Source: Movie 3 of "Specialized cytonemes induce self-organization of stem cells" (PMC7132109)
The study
The authors film single mouse embryonic stem cells (ESCs) beside trophoblast stem cells, or beside microbeads carrying purified Wnt protein, which stand in for a local niche signal. They test how ESCs interact with these sources, using different Wnt ligands, control beads, inhibitors and knock-outs of Wnt pathway components.

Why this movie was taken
It is part of the basic description of ESCs with Wnt3a beads. The cells are wild type. Wnt3a, which supports ESC self-renewal, is covalently fixed to the bead. Images are label-free, high-quality phase images from 3D hologram tomography, shown in grayscale in a single panel; there is no fluorescent marker, so no specific protein is reported. The beads are spheres, but nothing in the frames is labelled as a bead, and several small dark objects are present. The printed clock runs from 00:00 to 57:18 min:s, with distinct images about 8 s apart (calculated from the clock and frame count). Scale bar 20 µm.

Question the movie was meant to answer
How does a single wild-type ESC behave when a Wnt3a bead is close by?

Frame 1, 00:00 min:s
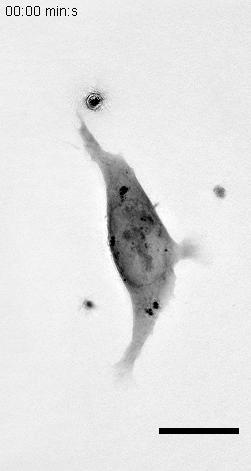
A single wild-type mouse ESC is spread on the substrate and held out by three protrusions, an arrangement that lets actin-driven extensions sample its surroundings. Its body spans about 70 µm from tip to tip. Contrast here comes from refractive index, so dense structures look dark: the large oval nucleus contains irregular dense bodies, probably nucleoli, and the compact dark clusters in the cytoplasm are probably lipid droplets or other dense vesicles.

One long, tapering process ends within a few micrometres of a round, ringed, highly refractile object, the best candidate for the Wnt3a bead, although nothing labels it. The opposite process ends in a faint, frayed tip, and a short, broad one fans out from the flank beside the nucleus, so the cell is not committed to one direction. Two other small objects lie off the cell and could be beads or debris.

In ESCs generally, Wnt3a binds Frizzled and LRP5/6 receptors and stabilises β-catenin, supporting self-renewal. Because this Wnt is immobilised, the cell must physically touch the bead to receive it. The movie asks whether the protrusions find, contact and hold that source. At this moment the nearby tip shows no clear contact, and one frame cannot tell whether it is advancing or retracting.

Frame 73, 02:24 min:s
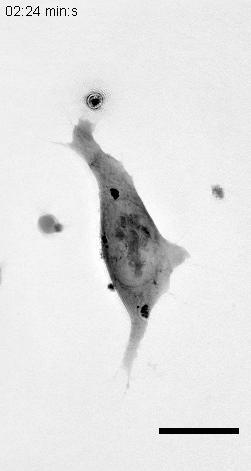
The ESC is actively remodelling all three protrusions within seconds, as expected from rapid actin assembly balanced by contraction and adhesion turnover. Its first approach to the putative Wnt3a bead is brief: between 00:06 and 00:18 the bead-side process sends a thin, filopodium-like thread alongside the bead and into its optical halo, then loses it by 00:30. Whether it touched cannot be resolved, and the bead does not move. The process then loses its tapered point, splays into fine spikes aimed in several directions, and fills in as a blunt, denser end, probably thicker or ruffling, that stops about 2–3 µm short.

The flank process lengthens into a spiky extension for roughly the first minute and a half, then shortens to a broad triangle. The opposite process sends out thin filaments that outreach its earlier tip, and then recedes and narrows, so its remaining strands could be filopodia or retraction fibres. The nucleus stays put, making this local probing rather than migration. Growth on several sides gives no evidence yet of Wnt-directed choice.

The ringed object stays fixed. One small loose particle drifts toward the cell within 6 s, and a similar granular body is then found stuck to that flank from about 00:30, so the cell surface probably caught it without any visible protrusion.

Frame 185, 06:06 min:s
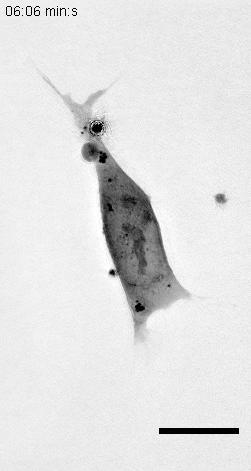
The ESC has apparently captured the putative Wnt3a bead and drawn it toward its body. A fine filopodium spans the gap to the bead at 02:36, several more reach it between 02:48 and 03:06 without moving it, and the blunt process meets it by about 03:36. Within the next 40 s the bead shifts roughly 4 µm cellward, then creeps closer. The stationary off-cell particle barely shifts, so this is not stage drift, and free particles drift the other way, from tail toward front, so the medium is not carrying it. That speed, about 0.1 µm/s, would suit filopodial pulling or rearward actin flow gripping a bound bead; in other work, thin ESC protrusions recruit Wnt3a beads toward the cell body with help from Wnt co-receptors (PMC8177892), but binding is not reported here.

Meanwhile the same process grows more than 10 µm past the bead and forks, so contact does not halt exploration. The flank process lengthens until about 04:54, then shortens, and the opposite tail withdraws while the nucleus hardly moves. Polarity is perhaps shifting beadward. A dense cluster, probably vesicular, also moves toward the process base, possibly along microtubules.

The smooth round body drifted in and stuck to the process, so attachment alone does not show Wnt specificity.

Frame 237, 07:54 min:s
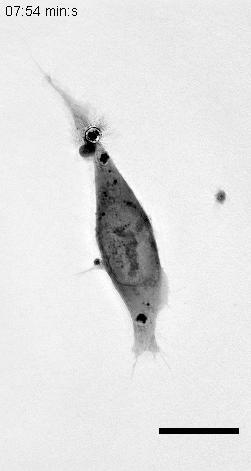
The ESC keeps its hold on the putative Wnt3a bead and pulls it in stepwise. For about a minute the bead stays put at the process. Between 07:00 and 07:18 it shifts roughly 1.5 µm cellward and then creeps until it abuts the smooth round body. A pause followed by a slip would suit rearward actin flow gripping the bead intermittently. The off-cell particle jitters by up to about 1 µm, so slower creep is less certain.

Beyond the bead, the process retracts one fork by about 07:00 and keeps the other, some 20 µm long. The flank process collapses into a low lamella, leaving the cell a spindle along the bead–tail axis.

The tail does not go on withdrawing: it regrows into a spiky fan by 06:42, then partly shrinks. Its own dense cluster also shifts tailward, so organelle movement is not exclusively beadward. A thin new filament appears on the far flank by 07:36. The cell is therefore becoming bipolar, not yet clearly committed toward Wnt.

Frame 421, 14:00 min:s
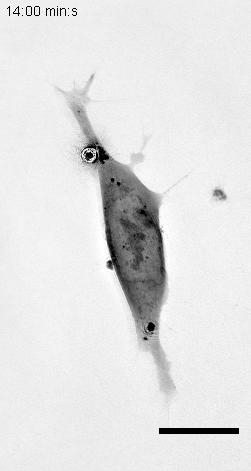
The ESC retains the putative Wnt3a bead throughout, with pulling that is reversible at first and then productive. The bead comes about 3 µm cellward by 09:30, slips back nearly 4 µm by 11:18, and then advances about 6 µm cellward by 14:00, roughly half of it after 13:00, ending beside the process base. These excursions are well beyond the off-cell particle's jitter. Intermittent coupling to rearward actin flow, or contraction and relaxation of the process, could explain them. Its altered rings may mean a height change.

The smooth round body loosens, slides past the bead and is free by 10:18, drifting away beyond the front as other loose particles do. The bead stays, so it is held more firmly than this body. The flank particle also stays attached, however, so Wnt specificity remains unproven.

Exploration continues: the distal process splays, the tail-side flank protrusion grows and collapses, and new extensions arise on the bead-side shoulder. The tail shrinks, then lengthens about 10 µm after 12:00, keeping the cell bipolar around a nearly stationary nucleus. The tail's dense cluster loosens into granules and regroups, suggesting gathered vesicles or droplets.

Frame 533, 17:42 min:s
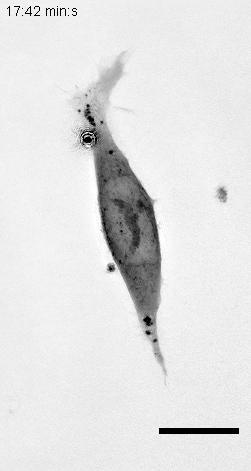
The ESC shifts from mostly local probing to moving along the process that holds the putative Wnt3a bead. Nucleus and bead both advance about 4 µm in the same direction while the off-cell particle only jitters, so bead-to-nucleus spacing barely changes: the bead is now carried along rather than pulled inward. This fits a stable attachment to a part of the cell moving with the body.

Both shoulder extensions shrink until the flank is smooth, and the tail, after a brief fan at 14:36–15:12, thins and shortens. Beyond the bead, the splayed end gives way by 17:42 to a broad lamella reaching some 8–10 µm further. The dense cluster passes the bead and spreads as granules into this process, probably by microtubule transport or cytoplasmic flow. Together these changes suggest front–rear polarity, with actin growth ahead and contraction behind. Whether Wnt directs it is untested.

The flank particle stays beside the cell but keeps its place as the body slides past, so it is not rigidly coupled to the advancing body as the bead appears to be.

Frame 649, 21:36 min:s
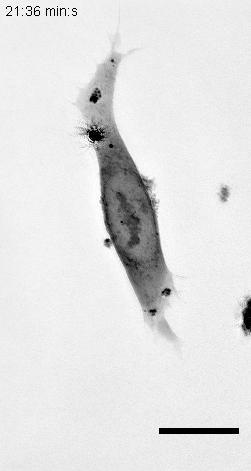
The ESC holds the putative Wnt3a bead while pulling in its tail and extending its front, though the body's advance slows: the nucleus gains only about 1 µm. The bead stays beside the process until 20:18, then shifts about 2 µm inward onto it, possibly riding up on the lamella now spreading there. The process ruffles at its tip at 20:18, then sends a thin filament well ahead, probably a filopodium.

At the rear, the thin tail shortens by about 6 µm, as contraction would produce. The cell still probes there: a flank lamella with filopodia appears by 19:00 and shrinks after 19:42, then a new tail fan opens. One dense cluster moves to that lamella's base; the bead-side granules regroup, suggesting trafficking follows both ends. Polarity remains incomplete.

A rough, granular patch grows in place on the bead-side shoulder from about 20:20, with no object seen arriving, so surface folds or small blebs are likelier than captured debris.

On the other flank, the particle that the body had slid past now travels about 6 µm frontward, outpacing the nucleus. The cell can therefore move surface cargo that is not evidently Wnt3a.

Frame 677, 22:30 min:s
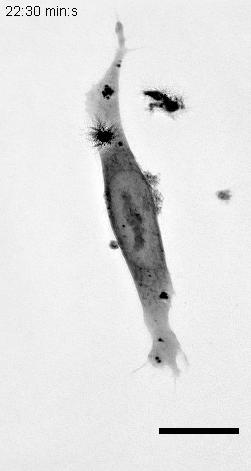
The ESC re-extends its tail instead of completing its retraction, so the front–rear polarity suggested earlier weakens and the cell is again bipolar. The tail lengthens by roughly 6–8 µm, mostly before 22:12, then swells into a rounded end bearing spikes, probably filopodia. One dense cluster enters it as separate granules, covering about 10 µm in the first 30 s and then slowing. That speed would fit microtubule motors or cytoplasm flowing into the growing tail.

At the other end, the tip fans out, then narrows into a thin stalk with a dense knob by 22:24. The bead-holding process straightens by swinging about 3 µm sideways, and the putative Wnt3a bead follows by about 2 µm. With little inward movement, the bead is probably carried by the process rather than actively pulled.

An irregular aggregate, debris or clumped beads, drifts past at about 1 µm/s without visible contact, so the tail's regrowth, already under way, need not be a response to it.

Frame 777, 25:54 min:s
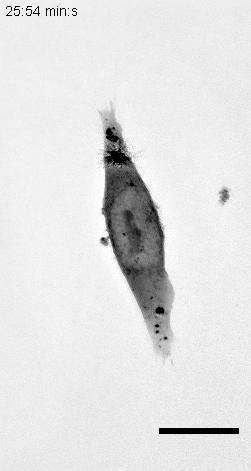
The ESC now withdraws the process that reaches beyond the putative Wnt3a bead, undoing the beadward front, but keeps the bead. The distal tip retracts about 20 µm, slowly at first, then nearly 10 µm after 25:18, leaving a frayed stub. That late jump would fit tip adhesions releasing under actomyosin tension.

The drifting aggregate brushes the distal process at 22:48–22:54 and leaves the field by 23:06 without being captured. The slow retraction had already begun by 22:42, so this contact need not cause it. The aggregate shows the same spiky halo as the bead, so the bead's spikes are probably optical, not filopodia.

The bead moves about 6 µm cellward, nearly half of it in the last 36 s, and settles across the narrowed process. The nucleus shortens and shifts about 2 µm tailward, so only part of the bead's movement closes the distance between them; the whole region is contracting.

The distal dense cluster scatters, then regroups closer to the bead, and one granule travels about 10 µm toward the nucleus, suggesting inward transport or flow. The tail loses its swollen end but shortens only slightly, its dense cluster moves outward, and its flank briefly extends a filament. Holding the bead evidently does not fix the cell's front there.

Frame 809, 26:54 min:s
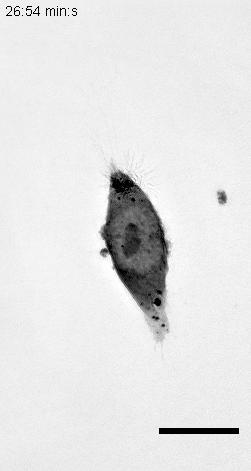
The ESC contracts at both ends, ending most of its beadward extension while keeping the putative Wnt3a bead at its shortened front. The distal tip retracts about 15 µm, fastest between 26:00 and 26:24 (roughly 0.4 µm/s), then slows as it reaches the bead. Fine threads left along its former path are probably retraction fibres, still anchored after broader adhesions released under actomyosin tension.

The tail shortens by about 4–5 µm, so the cell is gathering itself in rather than migrating away from the bead. The nucleus becomes shorter and rounder and shifts about 2 µm tailward, as falling axial tension would allow. The elongated chain of nucleolar material draws together into a compact body, shrinking from about 12 to 9 µm in length. Prophase rounding is therefore possible, because a cell can begin to round while its nucleoli and envelope are still intact, but simple loss of stretch would look similar. Small bulges on both flanks and a brief one near the bead could be blebs or ruffles.

The distal dense cluster reaches the bead and merges with it visually, making uptake impossible to judge. The flank particle moves tailward about 3 µm, much like the nearby nucleus, so it is probably carried passively.

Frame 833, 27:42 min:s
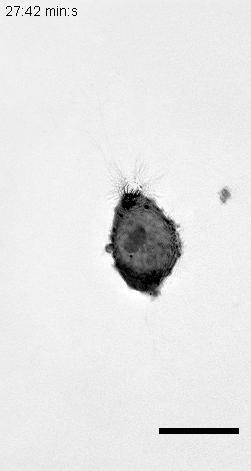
The ESC rounds up, losing about 16 of its 42 µm length in 48 s while the nucleus stays almost in place. The tail accounts for roughly 11 µm, more than half of it between 27:06 and 27:18 (about 0.5 µm/s), as expected if adhesions released under actomyosin tension. Fine strands briefly remain behind it. Its dense granules crowd up against the cell body, and the pale, smooth lobe left at the tail by 27:30, possibly a bleb, then shrinks.

The flank opposite the attached particle, which already carried a small rough patch, becomes rough along much of its length from 27:06, probably as surplus membrane folds or blebs. The nucleus becomes rounder and its nucleoli turn and compact further, to about 7–8 µm, but persist. Rounding before mitosis is a growing possibility, although no nuclear breakdown or condensed chromosomes are visible.

The front withdraws about 5 µm and keeps the putative Wnt3a bead. The bead's rings reappear at the cell's apex by 27:30, distinct from the dense cluster, so complete uptake now looks unlikely. Threads still run forward from this end, probably retraction fibres.

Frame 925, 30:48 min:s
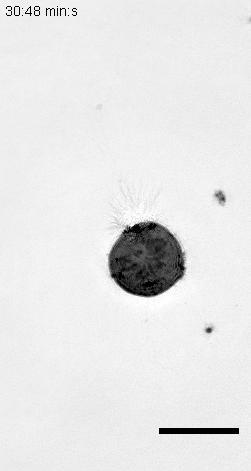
The ESC is probably entering mitosis. It finishes rounding into a sphere about 19 µm across, mostly by 28:48, and its large nucleolus fades between 28:12 and 28:48 along with the clear nuclear outline. Nucleolar disassembly followed by nuclear envelope breakdown would explain this. By 29:48 pale strands radiate from the cell centre, and rod-like dense bodies then lie among them, suggesting prometaphase chromosomes being arranged by a spindle. No metaphase plate or division axis is evident yet.

The earlier retraction of both ends was therefore probably early mitotic rounding, not a loss of interest in the bead. A contractile actin cortex and rising internal pressure typically drive such rounding.

The front edge recedes about 7–8 µm while the opposite edge hardly moves. The bright, spiky halo attributed to the putative Wnt3a bead follows by about 6 µm, so the bead probably remains attached, although its rings are unclear. Dense clusters, probably vesicles or droplets, stay near both former ends, outside the presumed spindle region.

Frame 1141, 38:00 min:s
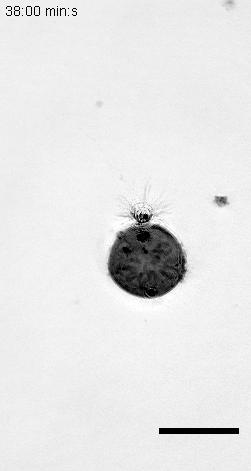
The ESC remains in what is probably prometaphase, holding its rounded shape while the spindle captures and arranges chromosomes. From 34:24 a pale centre is surrounded by rod-like dense bodies pointing outward, clearest on the side away from the bead by 38:00. This would fit condensed chromosomes with arms radiating from an aster, or a chromosome rosette around a spindle seen nearly end-on. Nine minutes after presumed nuclear breakdown there is still no plate, so attachment and alignment appear incomplete.

The putative Wnt3a bead stays at the same cell margin, and its rings return outside the cell outline by 34:24–36:48, so it is held at the surface rather than engulfed. Its sharper outline probably reflects a change in height. In other work, ESCs orient their spindles toward Wnt3a beads but not toward chemically inactivated ones (PMC8177892), but no axis can be read here.

Scattered vesicles or droplets gather into compact clusters at the periphery by 33:12, and one shifts to lie beneath the bead, away from the radiating bodies. A small round body recurs on the flank where the earlier particle sat, and by 36:00–37:00 it lies nearer the bead. It is probably that particle still attached to the rounded surface; a second, free particle drifts past it at 32:00 without sticking.

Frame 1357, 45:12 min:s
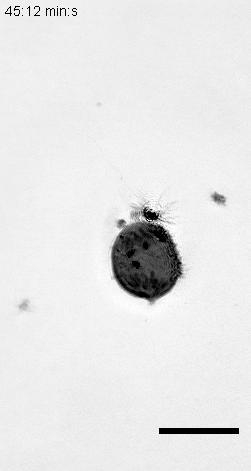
The ESC completes chromosome alignment and enters anaphase. The rosette of rod-like bodies, presumably prometaphase chromosomes, persists until about 44:00. Between 44:12 and 44:30 the rods draw together from the far side into one band across the cell centre, most simply a metaphase plate seen nearly edge-on and lying roughly across the bead–tail axis. From about 44:36 the band splits. Pale parallel strands, probably spindle fibres, cross the gap at 44:42, and by 45:00 two rod-bearing sets lie on either side of a paler middle, about 9 µm apart, widening to about 11 µm by 45:12. The cell meanwhile turns slightly oval, narrowing to about 17.5 µm and forming a small point opposite the bead, but has no furrow yet. One flank also roughens further, suggesting cortical blebs or folds.

The putative Wnt3a bead stays at the same margin, and the axis joining the two sets points to within about 15° of it. Wnt could bias the axis, but retraction fibres also orient spindles in other cells (PMC4910015). Here faint threads still extend beyond the bead and the former long axis runs nearly the same way, so these cues cannot be separated.

One dense cluster overlies the central region from about 40:30, so these bodies are not strictly excluded from it. The small shoulder body, probably the flank particle, remains on the surface.

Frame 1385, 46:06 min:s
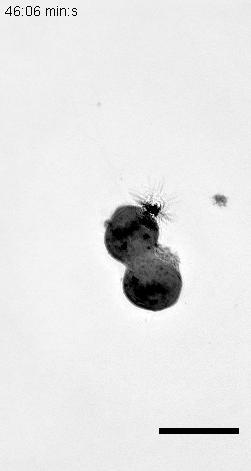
The ESC finishes chromosome segregation and starts cytokinesis. The two presumed chromosomal sets, about 13 µm apart by 45:24, compact into bands and separate to about 16 µm as the cell elongates from roughly 20 to 27 µm, consistent with spindle elongation in late anaphase.

A furrow indents by 45:36–45:42 and narrows the waist to about 9–10 µm, as an actomyosin ring would. Rough membrane beside the furrow, on the flank that was already rough, is probably surplus surface folding as the equator contracts. A pale bulge beside the bead rounds into the new daughter, perhaps after polar cortex relaxation.

The putative Wnt3a bead stays with one of two similar-sized daughters. The division axis points to within about 12° of it as the furrow forms, then swings to about 25° off as the daughters shift, leaving the bead slightly off its daughter's pole. In other work, wild-type ESCs orient division toward Wnt3a beads but not toward inactivated ones (PMC8177892). This single division fits that, but the interphase axis was similar, so it cannot show cause. The small shoulder body separates slightly and touches again, so it is a particle, not a bleb, and it too stays with the bead-holding daughter.

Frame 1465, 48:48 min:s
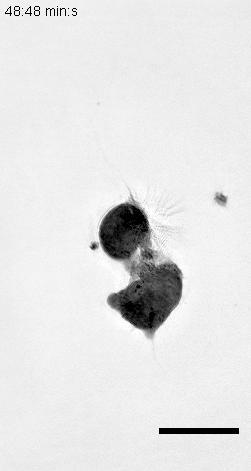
The ESC finishes furrow ingression, and its two daughters begin leaving mitosis at different rates. The cleft deepens by 47:00; from 47:30 only ruffled membrane and a narrow connection span it. A dense knot there at 48:48 could be a midbody or folded membrane, so abscission cannot be judged.

The far daughter re-spreads first, as expected when cortical tension falls and adhesion returns. It pushes out a smooth side lobe by 47:30, perhaps a bleb, and by 47:54 a pointed tail that ends in a fine thread, possibly following an old retraction fibre. Its dense chromosome band becomes indistinct after 47:54, which would fit decondensation.

The daughter with the putative Wnt3a bead stays rounder, sending a spike along the former front's thread only by 48:48. The bead's halo shifts about 4 µm from near the pole to the flank facing the cleft, so its polar position was temporary. Wnt contact could delay spreading, but one pair cannot show that.

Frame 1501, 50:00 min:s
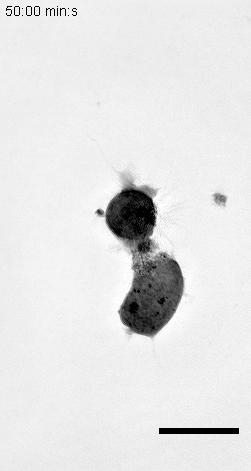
The two daughters move apart but stay linked, and both now show post-mitotic protrusive activity. The far daughter becomes a smoother, paler, elongated cell, probably as it flattens and its cortex relaxes; discrete dense granule clusters stand out in it, probably vesicles or droplets, but no nuclear outline is clear. Its side lobe is reabsorbed by about 49:24, supporting a bleb, while a spiky opposite-flank extension peaks then and collapses within 24 s.

The daughter with the putative Wnt3a bead stays round, shifts about 4 µm away from its sister, and makes thin, ruffled lamellae at the former front after 49:36, so re-spreading is delayed rather than blocked. A lobe facing the cleft, probably a bleb, disappears by 49:36. The bead's halo stays on its flank. The small shoulder body moves about 8 µm, twice the daughter's shift, suggesting that this daughter also rolls.

The connecting knot persists. At roughly 3 µm wide it seems large for a midbody alone, so it probably includes folded membrane; abscission is not evident.

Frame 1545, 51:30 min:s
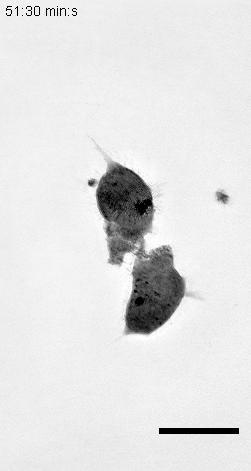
The bead-holding daughter now leaves its rounded state, about three to four minutes after its sister. Its body lengthens from a 12–13 µm sphere to an oval roughly 17 µm long, mostly after 50:42, and turns paler, as expected if cortical tension falls and the cell thins. Its front lamellae give way to one tapering process along the former thread, possibly guided by a retraction fibre. A dense cluster, probably vesicles or droplets, becomes distinct beside the flank carrying the bead's halo. From about 51:00 the halo's long spikes fade there while a fine radial pattern begins to spread over the cell body, so the putative Wnt3a bead is probably still attached and coming to lie over the flattening cell. Contact evidently does not prevent re-spreading.

Between the daughters, ruffled membrane and a rounded lobe, probably a bleb, form a looped bridge by 50:30. The lobe withdraws and the ruffled mass swings onto the bead-side daughter by 51:30, leaving ragged, narrow strands. My earlier dense knot was thus mainly folded membrane; a midbody could remain, and abscission is not shown.

The far daughter keeps a pointed flank protrusion from 50:30, while one of its granule clusters disperses.

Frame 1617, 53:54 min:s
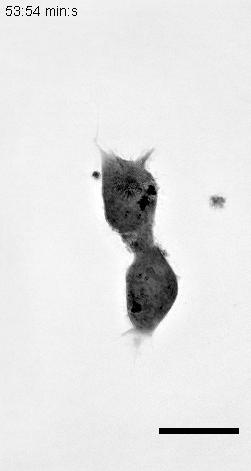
The daughters stop looking separated and re-establish broad contact. The bead-side daughter extends a smooth lamella past the shrinking ruffled mass, meets its sister by 52:42 and forms a neck about 5–6 µm wide by 53:54. The sister's granular rim stays distinct until about 53:30, so overlapping membranes, perhaps held by E-cadherin as in other ESCs, seem likelier than furrow regression. A residual cytoplasmic bridge cannot be excluded.

Both cells keep re-spreading. The bead-side daughter's front broadens between two horns, one at the old thread, the other arising after a flank spike at 51:54–52:42 recedes. The far daughter loses its flank spike by 53:30 and fans out at its outer pole, so protrusion shifts away from the contact.

A starburst with a dark core becomes clear over the bead-side daughter by 52:06–52:24 and sharpens by 53:06, beside the dense cluster. It is probably the putative Wnt3a bead's optical halo, so the bead has moved from the flank to overlap the cell body. In other work, ESCs bring Wnt3a beads from the periphery toward the cell centre (PMC8177892); here flattening of the daughter beneath the bead could do the same. Riding on top and uptake look alike, and condensed chromatin is a weaker alternative.

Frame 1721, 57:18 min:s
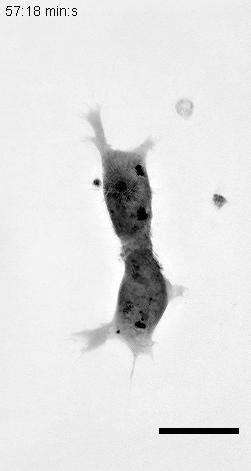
The two daughters end the movie in contact and spreading, each probing again much as their mother did. The bead-side daughter alternates between its two front horns: one extends as a paddle by 55:36–56:12 and then shortens, while the other grows from the old thread into a broad process about 11 µm long. Competition for actin or membrane could explain this. The far daughter switches outer-pole lamellae similarly and regrows a flank protrusion by 57:18, so protrusive recovery does not require holding the bead.

The neck widens to about 7–8 µm, yet dense curved margins persist on both sides, supporting overlapping cells; abscission remains unresolved. The bead-side granules split into two clusters about 11 µm apart, probably by vesicle transport. An elongated dense body in the far daughter, clearest around 55:36, may be a re-forming nucleolus.

The starburst keeps its place around a round, dark core, and bead-like concentric rings show within it at about 54:18, favouring the putative Wnt3a bead over chromatin. The same daughter still carries the small surface particle on its flank. One daughter therefore probably inherits the bead, but it also inherits other cargo, and no marker here reports Wnt response or fate.

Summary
The ESC works as an exploring, adhesive cell: actin-driven protrusions probably sample its surroundings, and contraction draws captured objects inward. At 00:00 it is spread, with three protrusions, one ending about 3 µm from the putative Wnt3a bead. Filopodia approach the bead at 00:06–00:18 and 02:36–03:06; the process meets it by 03:36, and the bead then moves cellward in reversible steps, while protrusions continue to grow and collapse elsewhere. The cell becomes more polarised beadward by 17:42, then bipolar again by 22:30. From 22:30 to 28:48 it retracts both ends and rounds, keeping the bead at its margin. The nucleolus compacts, and it and the nuclear outline fade around 28:12–28:48; radiating rods, presumably chromosomes, mark a probable prometaphase. They gather into a central band, probably a metaphase plate, at 44:12–44:30, split from about 44:36, and lie in two clear sets by 45:00. A furrow appears by 45:42, and ingression is advanced by 47:30. One daughter keeps the bead. The other re-spreads first, but both are spreading, probing and touching by 57:18. Bead identity is inferred from appearance, and abscission is unresolved.

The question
The movie answers partly. This wild-type ESC reaches a nearby probable Wnt3a bead with thin protrusions (02:36–03:36), pulls it in (by 04:16, 07:00–07:18, 11:18–14:00), and probably keeps it through rounding (27:42), division (46:06) and re-spreading (57:18). By 27:42 the bead has moved roughly 20–25 µm cellward, against the drift of free particles seen early on, mainly as the process shortens. The chromosomes then separate within about 15° of the bead's direction. Other work reports that wild-type ESCs recruit Wnt3a beads and orient division toward them, but not toward inactivated ones (PMC8177892). Here the former cell axis and retraction fibres point much the same way, so the cause of the alignment is open. Contact does not stop probing, fix polarity or prevent mitosis, and a wild-type ESC in a companion movie with no bead evident turns over similar protrusions. The movie cannot show that Wnt drives any of this: a round body attached and then drifted off by 10:18, a small particle probably rode the cell surface from about 00:30 to the end, one cell was filmed, and there is no control bead or marker of Wnt response or fate. The bead's position is least certain when only its halo is visible, especially at 46:06–52:06, and uptake remains possible at the end.

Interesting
First, the bead-side daughter regrows a process along its mother's front thread (48:48–57:18), and the far daughter's tail may also follow a retraction fibre. Fibres could pass the mother's shape to the daughters. The regrowth is clear; guidance is moderately likely. Laser-cut the fibres during mitosis, or track them with membrane and integrin labels.

Second, the bead-holding daughter re-spreads three to four minutes after its sister. The bead could delay spreading through load or Wnt signalling, or mitotic exit could simply differ. The delay is fairly clear, its cause unknown. Compare many pairs with Wnt3a, inactivated-Wnt and bare beads, with actin and myosin reporters.

Third, dense granules repeatedly disperse and regroup near protrusions (17:42, 22:30, 25:54), and clusters occur in both daughters (57:18). Similar clusters occur in the companion wild-type cell, so they need no bead contact. They may be lipid droplets or endolysosomes carried by microtubules and shared at division. Movement is certain, identity weak. Use lipid and lysosome dyes, with nocodazole.

